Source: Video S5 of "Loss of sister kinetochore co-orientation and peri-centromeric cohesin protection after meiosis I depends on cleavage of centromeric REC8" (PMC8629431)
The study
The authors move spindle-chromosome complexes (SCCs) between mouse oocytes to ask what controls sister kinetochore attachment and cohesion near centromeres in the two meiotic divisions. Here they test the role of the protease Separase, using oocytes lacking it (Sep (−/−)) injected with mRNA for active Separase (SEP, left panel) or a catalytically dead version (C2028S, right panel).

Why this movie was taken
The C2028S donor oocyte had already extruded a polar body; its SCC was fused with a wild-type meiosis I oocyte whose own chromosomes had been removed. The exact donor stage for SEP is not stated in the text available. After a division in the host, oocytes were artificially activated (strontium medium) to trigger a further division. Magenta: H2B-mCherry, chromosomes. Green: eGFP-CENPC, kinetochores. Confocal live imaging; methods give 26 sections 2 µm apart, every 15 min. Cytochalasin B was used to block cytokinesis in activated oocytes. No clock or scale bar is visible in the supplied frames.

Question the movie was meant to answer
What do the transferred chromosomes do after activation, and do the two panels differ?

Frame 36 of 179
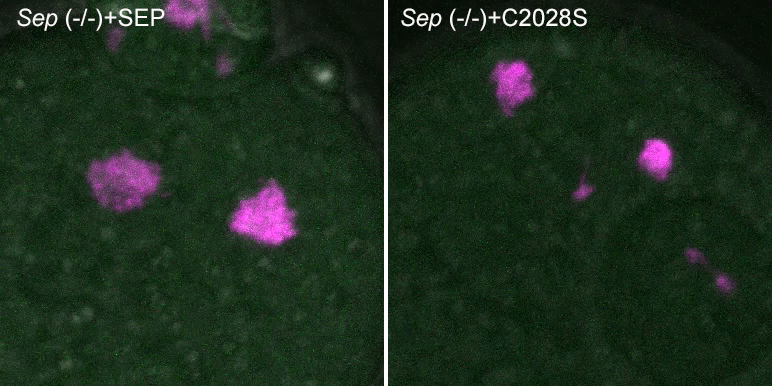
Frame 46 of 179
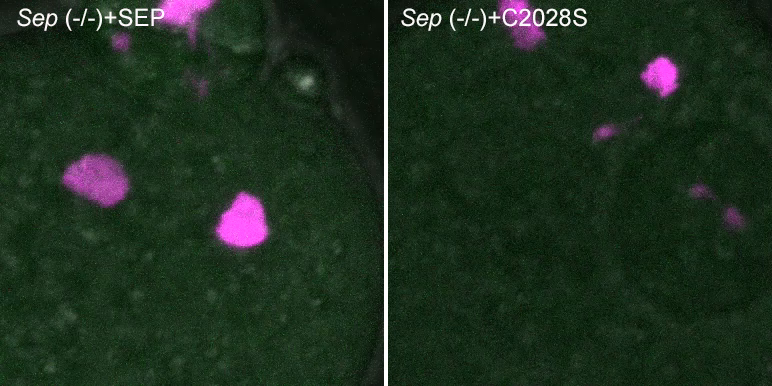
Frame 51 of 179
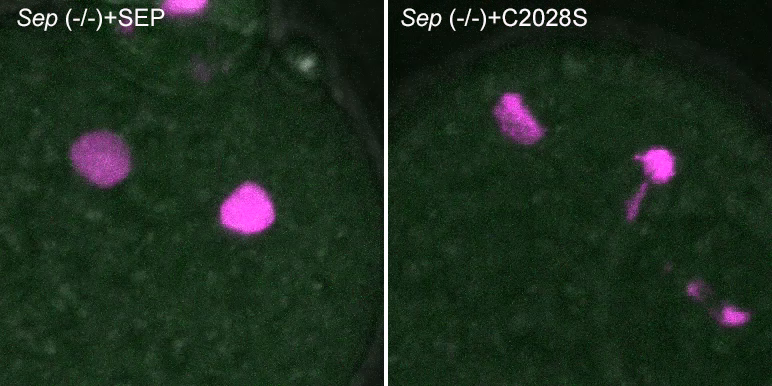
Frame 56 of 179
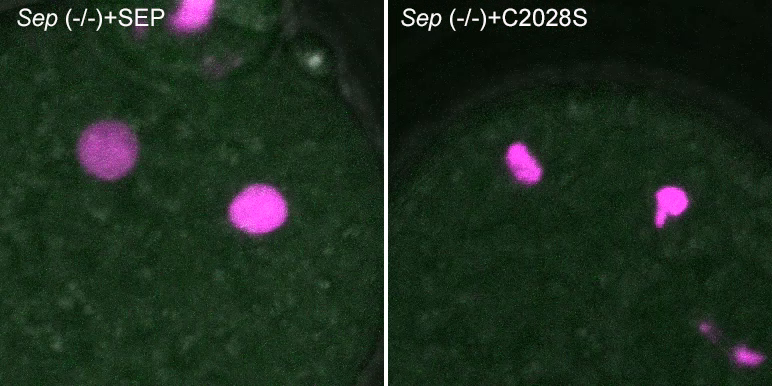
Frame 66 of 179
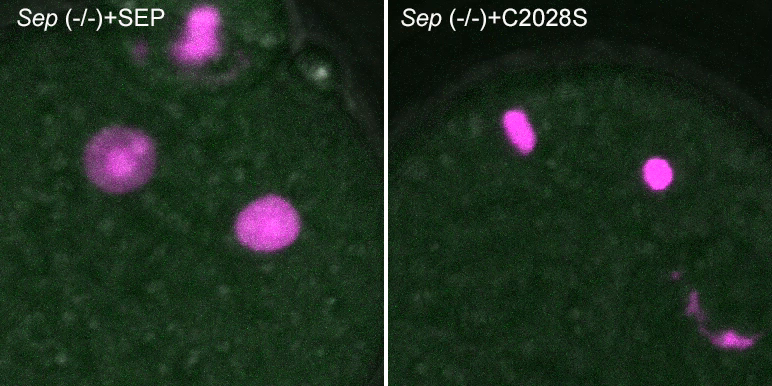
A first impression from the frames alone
Nuclear formation is very late in C2028S, with prolonged compaction before any swelling. Seen: both C2028S sets have parted by about frame 26, then get smaller, smoother and denser until roughly 96-111. Only then do they dim and widen, and neither ever shows the broad pale nucleoplasm that SEP has by 71-86. Established: envelope sealing and import after Cdk1/MAPK decline normally swell telophase chromatin. Inference: M-phase exit may be slow or partial, envelope assembly may be poor, or the chromatin may resist decondensation, perhaps because it went through an earlier exit without cleavage. The background question concerns cohesion and does not predict this delay.

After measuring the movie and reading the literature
One egg's nuclei swell hours late
In the single egg shown whose chromosomes had left meiosis I with only inactive Separase, both chromosome sets parted and rounded up nearly on time but stayed small and dense about 2.5 to 5 hours longer than in the single comparison egg before swelling; the cause is untested and ordinary egg-to-egg variation would suffice.

The tests that would settle cause (replicates, chromosome counts, kinase and envelope markers) cannot be run here. What follows compares 1 C2028S oocyte with 1 SEP oocyte.

Both enter anaphase almost together, 111 and 126 min after activation on the paper's clock. The movie repeats each time point about five times, at roughly 24.6 min per step. Both then gather their chromosomes into smooth dense balls. This is a shared intermediate: SEP shows it at frames 46-60, reaching its smallest outline about 150 min after anaphase; the right C2028S mass does so at about 195 min.

From there they diverge. SEP masses swell within three to four steps, reach about four times their smallest area and fill with H2B-mCherry. The right C2028S mass stays near 1050 px, begins swelling about 370 min after anaphase and reaches 3.3-fold. The left waits about 515 min and reaches 1.6-fold without gaining signal. Late on, the right mass has a paler body with a bright spot, resembling SEP about seven hours earlier. So late swelling is confirmed in 2 of 2 masses; the compact stage is not peculiar to C2028S, and 'never pale' fails for 1 of 2.

The delay follows rounding, the step usually attributed to envelope sealing and import (established knowledge; unmarked here). Slow M-phase exit alone fits imperfectly, since anaphase and rounding are nearly on time and two masses in one cytoplasm start about 2.5 h apart. Low chromatin content is plausible because C2028S donors put chromatin into a polar body unresolved, and compact area is about 0.4 of SEP. But the H2B signal of each mass is close to SEP left, though under half of SEP right, and is underestimated by clipping; published spreads do not look chromosome-poor by eye. I therefore favour ordinary oocyte variation, with content or health as possible contributors (about 55%). In mmc4, one of two activated oocytes with wild-type chromosomes begins swelling while the other is still lumpy.

A chromosome-borne memory of exit without cleavage remains possible (about 6-8%), but the wild-type host later carried these chromosomes through two further divisions.

Text passages found do not discuss this phase; Figure S3C stops at 160-175 min, and S3B plots anaphase only (SEP n=2, C2028S n=9). The nearest opened paper, on Gas6 knockdown, shows failed pronuclei after apparently normal maturation. Limited searches found no report for Separase-dead chromosomes. The deciding test is anaphase-to-swelling time in further SEP and C2028S oocytes, with chromosome counts and reduced-content wild-type controls.

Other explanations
1. Slow or partial whole-cell exit from M phase, or weak strontium response (about 25%, hard to separate from the above). For: all late events are late in both masses; MAPK fall is needed for pronuclei (abstract); C2028S anaphase times have a tail to 480 min in Figure S3B (n=9). Against: anaphase and rounding nearly on time; same-cytoplasm masses out of step; no recondensation seen. No kinase readout.
2. Chromosome-borne effect of an earlier exit without cleavage (about 8%). For: it is the intended difference; 2 of 2 masses late. Against: 1 oocyte; wild-type host later converts bivalents to dyads and dyads to chromatids; masses of the same history differ.
3. Carried-over protease-dead protein (about 4%). Against: wild-type host and on-time anaphase; protein level unmeasured.
4. Cortical position of the left mass (about 5%). Could explain left-right difference; distance not measured.
5. Focus, display or frame artefact (about 3%). Against: smooth curves at three thresholds, repeated frames removed, steady cytoplasmic signal. Plane versus projection is not stated and clipping limits sums.

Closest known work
Nearest opened, PMC3151302 (passages): Gas6 knockdown spares nuclear maturation but prevents pronuclear formation. Same: chromosome-level progress with poor nuclear formation. Differs: cytoplasmic RNAi defect, failure rather than delay, many eggs. What is left as new: only a delayed swelling after near-normal anaphase and rounding in 1 oocyte with C2028S-history chromosomes.
PMC8629431 (opened): source; segregation only.
PMC6101414 (opened, passages): small nucleolus precursor bodies fuse into one in pronuclei; an extra spindle gives multiple bodies. Relevant to the bright spots, not to timing.
PMC8013787 (opened, targeted search): no match for strontium, pronuclei or decondensation.
Not opened (search abstract or opening only): PMC4058113 MAPK fall and pronuclei; PMC6560220 DNA-bead nuclei in mouse embryos; PMC6165600 H2B fusion in nucleoli; PMC4171520 dominant-negative dead separase in worms.

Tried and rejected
Repeat-frame artefact: frames repeat fivefold but true time points progress. Bleaching/drift: cytoplasmic red steady in C2028S. Small H2B-mCherry pool: cytoplasmic red about 19-20 vs 25, a modest difference that does not explain a delayed area increase, though it could reduce later filling. Late fall in SEP area at threshold 15-25 (after step 29): largely a cut-off effect as the pale shell dims, smaller at threshold 10. 15 min interval rejected for the figure clock. Low chromatin as main cause, favoured in my first draft, was weakened by compact H2B sums close to SEP left.

